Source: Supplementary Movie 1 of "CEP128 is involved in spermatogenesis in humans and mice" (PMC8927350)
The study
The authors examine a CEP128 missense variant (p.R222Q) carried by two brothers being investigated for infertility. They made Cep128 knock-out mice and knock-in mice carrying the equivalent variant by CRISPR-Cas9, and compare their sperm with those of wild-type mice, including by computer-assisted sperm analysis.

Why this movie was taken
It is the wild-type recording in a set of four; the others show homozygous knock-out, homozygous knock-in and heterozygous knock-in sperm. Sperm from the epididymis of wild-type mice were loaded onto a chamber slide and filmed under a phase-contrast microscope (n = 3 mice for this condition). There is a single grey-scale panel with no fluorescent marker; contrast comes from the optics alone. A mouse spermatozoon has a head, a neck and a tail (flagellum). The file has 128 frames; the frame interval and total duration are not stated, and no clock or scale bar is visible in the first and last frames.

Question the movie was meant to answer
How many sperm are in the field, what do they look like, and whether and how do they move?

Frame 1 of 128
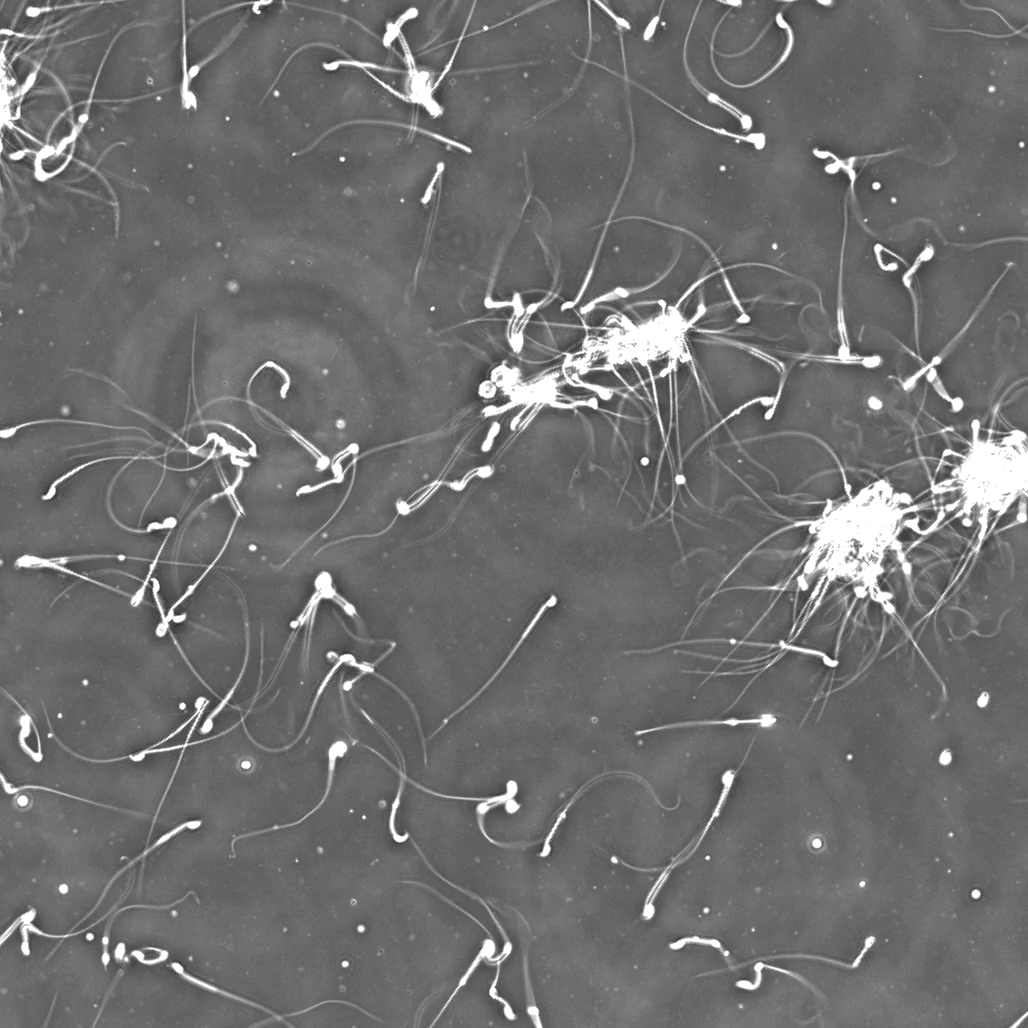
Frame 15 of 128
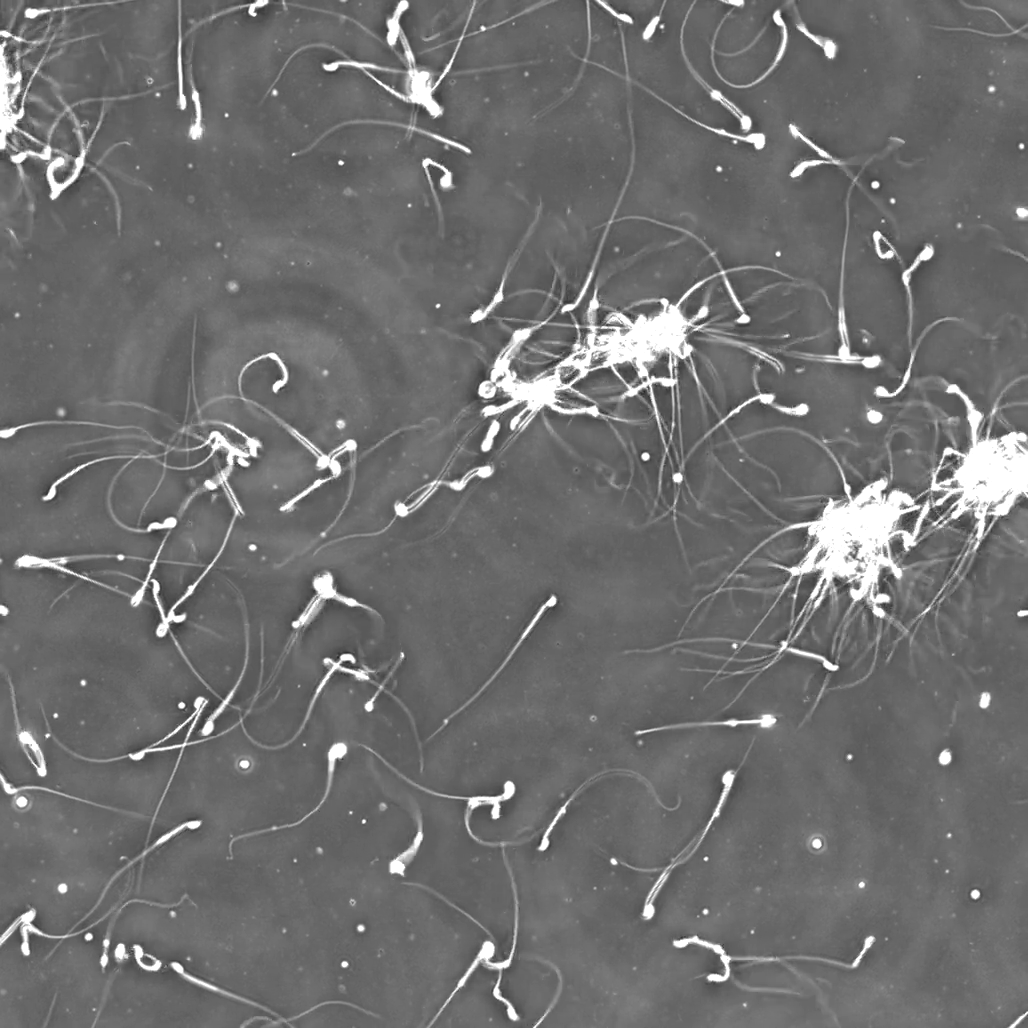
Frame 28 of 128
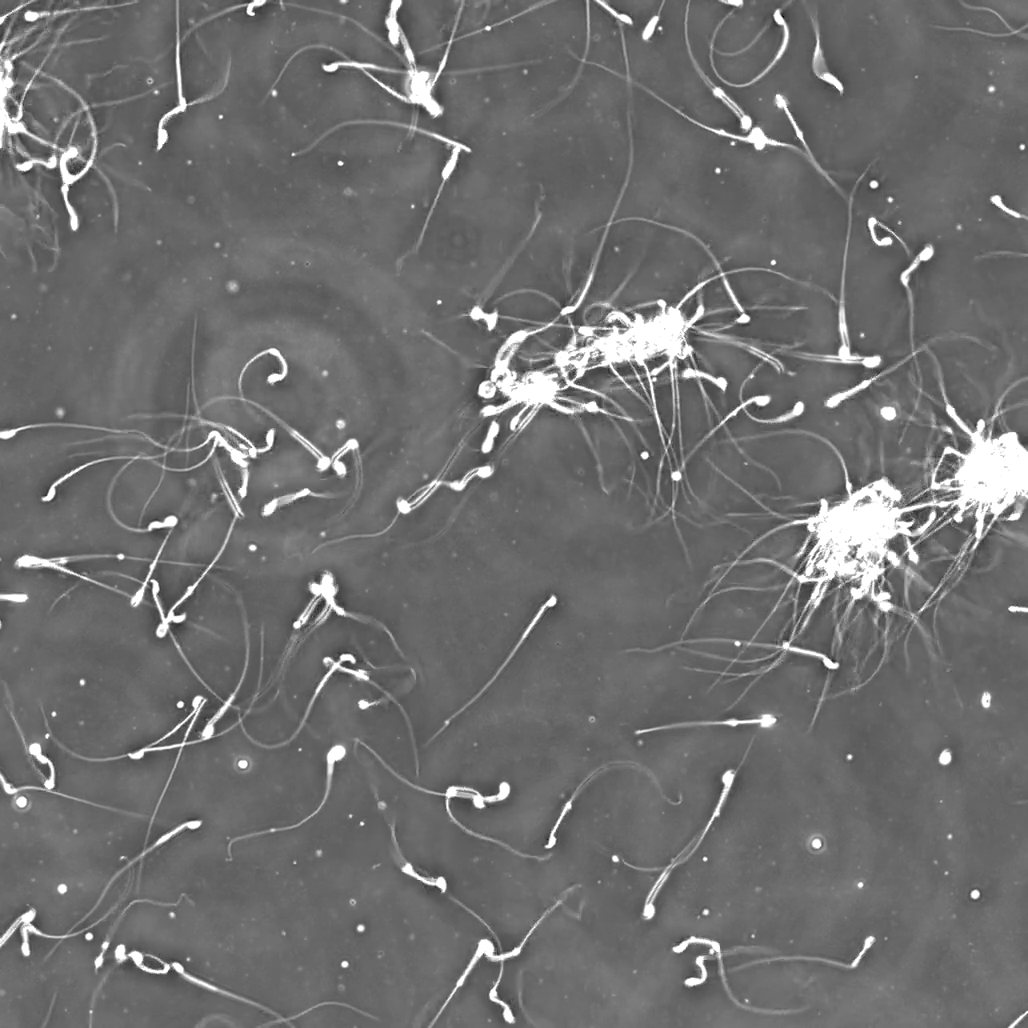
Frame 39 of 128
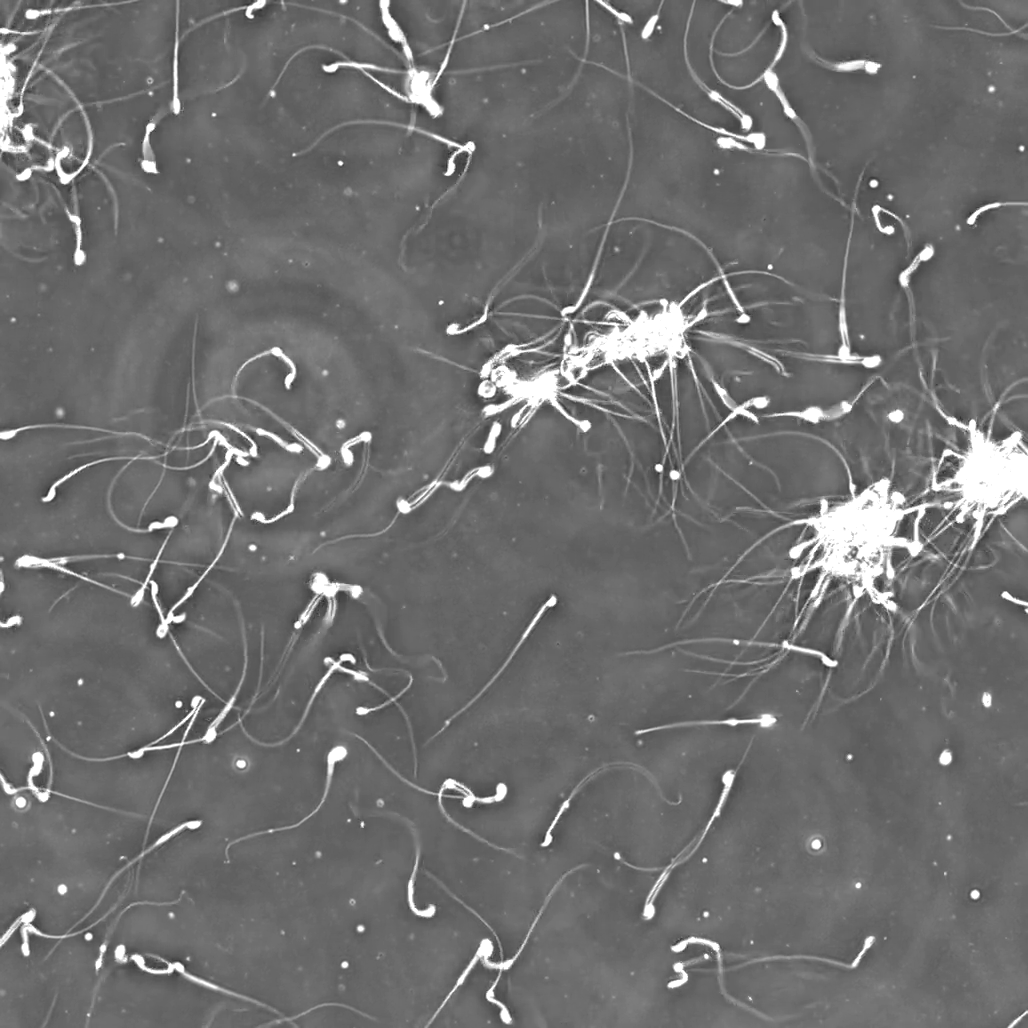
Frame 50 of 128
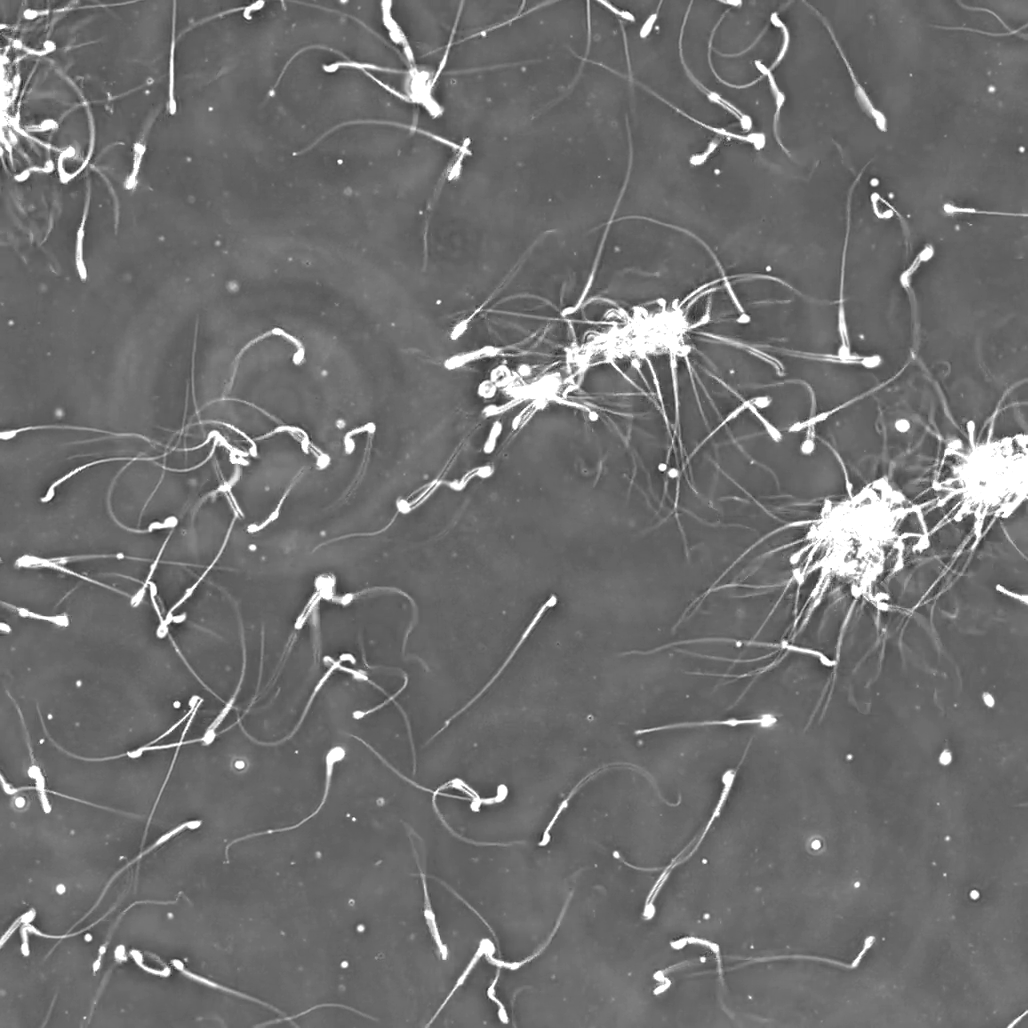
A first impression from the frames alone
A hooked, almost still sperm opens slowly and becomes a beating, advancing cell during the clip. Seen: for about the first 35-40 frames this cell keeps a tight hook in nearly the same place, while neighbours complete several beats. It then opens over about 30-40 frames, far longer than one 8-11-frame beat, and is nearly straight by about frames 73-84. After about frame 95 its head region smears and re-hooks as the cell moves outward toward the group left of the central cluster. Known: epididymal sperm are stored quiescent and are activated on dilution, through bicarbonate, calcium, pH and cAMP. Inference: this may be one cell switching from a held bend to cyclic beating. If so, some 'immotile' cells in a short clip are only in a long pause. Release of a stuck head or tail could look the same.

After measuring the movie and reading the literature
Tangled wild-type sperm flicks, then swims free
One hooked mouse sperm that seems still is already flicking its head while its tail lies across a stuck sperm, and it then moves off in steps and beats with large strokes, probably because the tail came free and not because the cell woke up.

Mouse sperm become motile when diluted from the epididymis. The first reader proposed that one hooked wild-type sperm was caught waking up. I followed that one cell; every statement below concerns 1 cell in 1 movie.

Limits first. One phase-contrast plane cannot show whether two tails touch, and nothing tests viability or activation. The tail crossing I first took for a fixed anchor is not fixed. My search for further cases missed the focal cell itself, so its lack of hits means little.

What is seen: the same cell stays hooked for about 38 frames and then leaves, without drift or splice. The bend apex moves 0.26 px/frame before frame 38 and 2.1-2.6 px/frame after, so the reader's onset is right. But the cell is not still before it. Its head swings through 52 degrees, and local change is 10.9 grey levels against 0.41 at an immotile sperm. A rhythm of about 5.8 frames is supported only in frames 8-38, a window chosen afterwards; two wider windows do not support it. Nor does the hook open gradually: it lasts until frame 69, with a brief dip at 52-53, and straightens by 71-72.

The tail changes first. It meets the flagellum of a stuck sperm in 36 of 36 frames (4-39), then in 6 of 11 and 6 of 14 frames of the two later blocks (48-58, 59-72). At frames 39-41 the crossing jumps 16 px as the cell starts to advance. The stuck flagellum lies about 1-3 px lower early than late, as if it had been pushed down and let go. Against a hold, the crossing had slid 20 px beforehand, the flagellum is lowest at 49-60 while another sperm passes across it, and the beat period seems to change from about 6 to about 8 frames.

I read this as an already motile sperm, entangled and working free (about 65%). A free cell changing its own beat (22%) and a push from the passing sperm (8%) remain open. Waking from quiescence is unlikely (4%), because movement precedes the onset. The cause is inferred throughout.

No second case was found: 0 of 5 heterozygote candidates, 0 of 5 KO, 0 of 82 KI objects. The paper's text passages, Figs 4-6, Supplementary Figs 4 and 7 and tables give only population motility and fixed morphology. Spontaneous release of tethered, beating mouse sperm was published in 2014 (PMC4354980). Only tail-side contact would differ. This is an ordinary event.

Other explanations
(1) Free cell that changes from a small one-sided beat to a large beat, overlap incidental, about 22%. For: sliding crossing, late straightening, period 6 then 8 frames. Against: jump of the crossing exactly at the onset, relaxation of the stuck flagellum.
(2) Disturbance by the beating sperm that passes across the stuck cell at about frames 45-66 (seen), about 8%. For: it overlaps the 48-52 and 67-72 steps. Against: the apex speeds up at 38-41, slightly earlier. My count of intruding bright pixels was uninformative.
(3) Quiescent cell activated by bicarbonate/calcium/cAMP, about 4%. For: dilution activates epididymal sperm (established knowledge). Against: it flicks from the first frames. No viability or stimulus test exists.
(4) Rigid angulation at the droplet/annulus that gives way, about 1%: the bend keeps varying and re-forms in later cycles.
(5) Drift, splice or a different cell: excluded by checks.

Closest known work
Nearest, passages opened: PMC4354980 (Babcock et al. 2014). Mouse sperm loosely tether to surfaces or other cells, keep beating, and spontaneously detach to swim freely (their Fig. 5, 3.9 Hz, beat unchanged on detachment). Same: an apparently held, moving mouse sperm becomes free. Different: tethered at the base of the head, full beat before release; here the tail overlaps another sperm, the movement before release is small, and the apparent period differs. Left as new: only the tail-side contact and the possible period change, in 1 cell.
PMC8159377 (passages opened): head-tethered mouse sperm beat at about 7 Hz; no release studied in the passages read.
PMC2991337 (abstract opening only): bicarbonate activation of mouse sperm; not tested here.
PMC10063217 (abstract opening only): curvature-control model of waveform change.

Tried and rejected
Rejected after checking: my first claim that the tail crossing hardly moves through frame 47; measured, it slides 20 px and then jumps. My first onset at 48-52; the apex speeds up at 38-41.
Not used: first montage centred too low; contaminated static patch; lag-distance test on the hook patch, which dips at lags 4-5 and 12 and is weak; focal orientation SD of 82 deg, inflated by axis wrap; tracker points at frames 88-90, where the head was lost; argmax shift of the stuck flagellum and intruder pixel count, replaced by the centroid measure or left unused. The tail below the crossing was too faint to track.
Rhythm not significant over 4-38 and 4-50. Held-then-gone scan missed the focal cell.

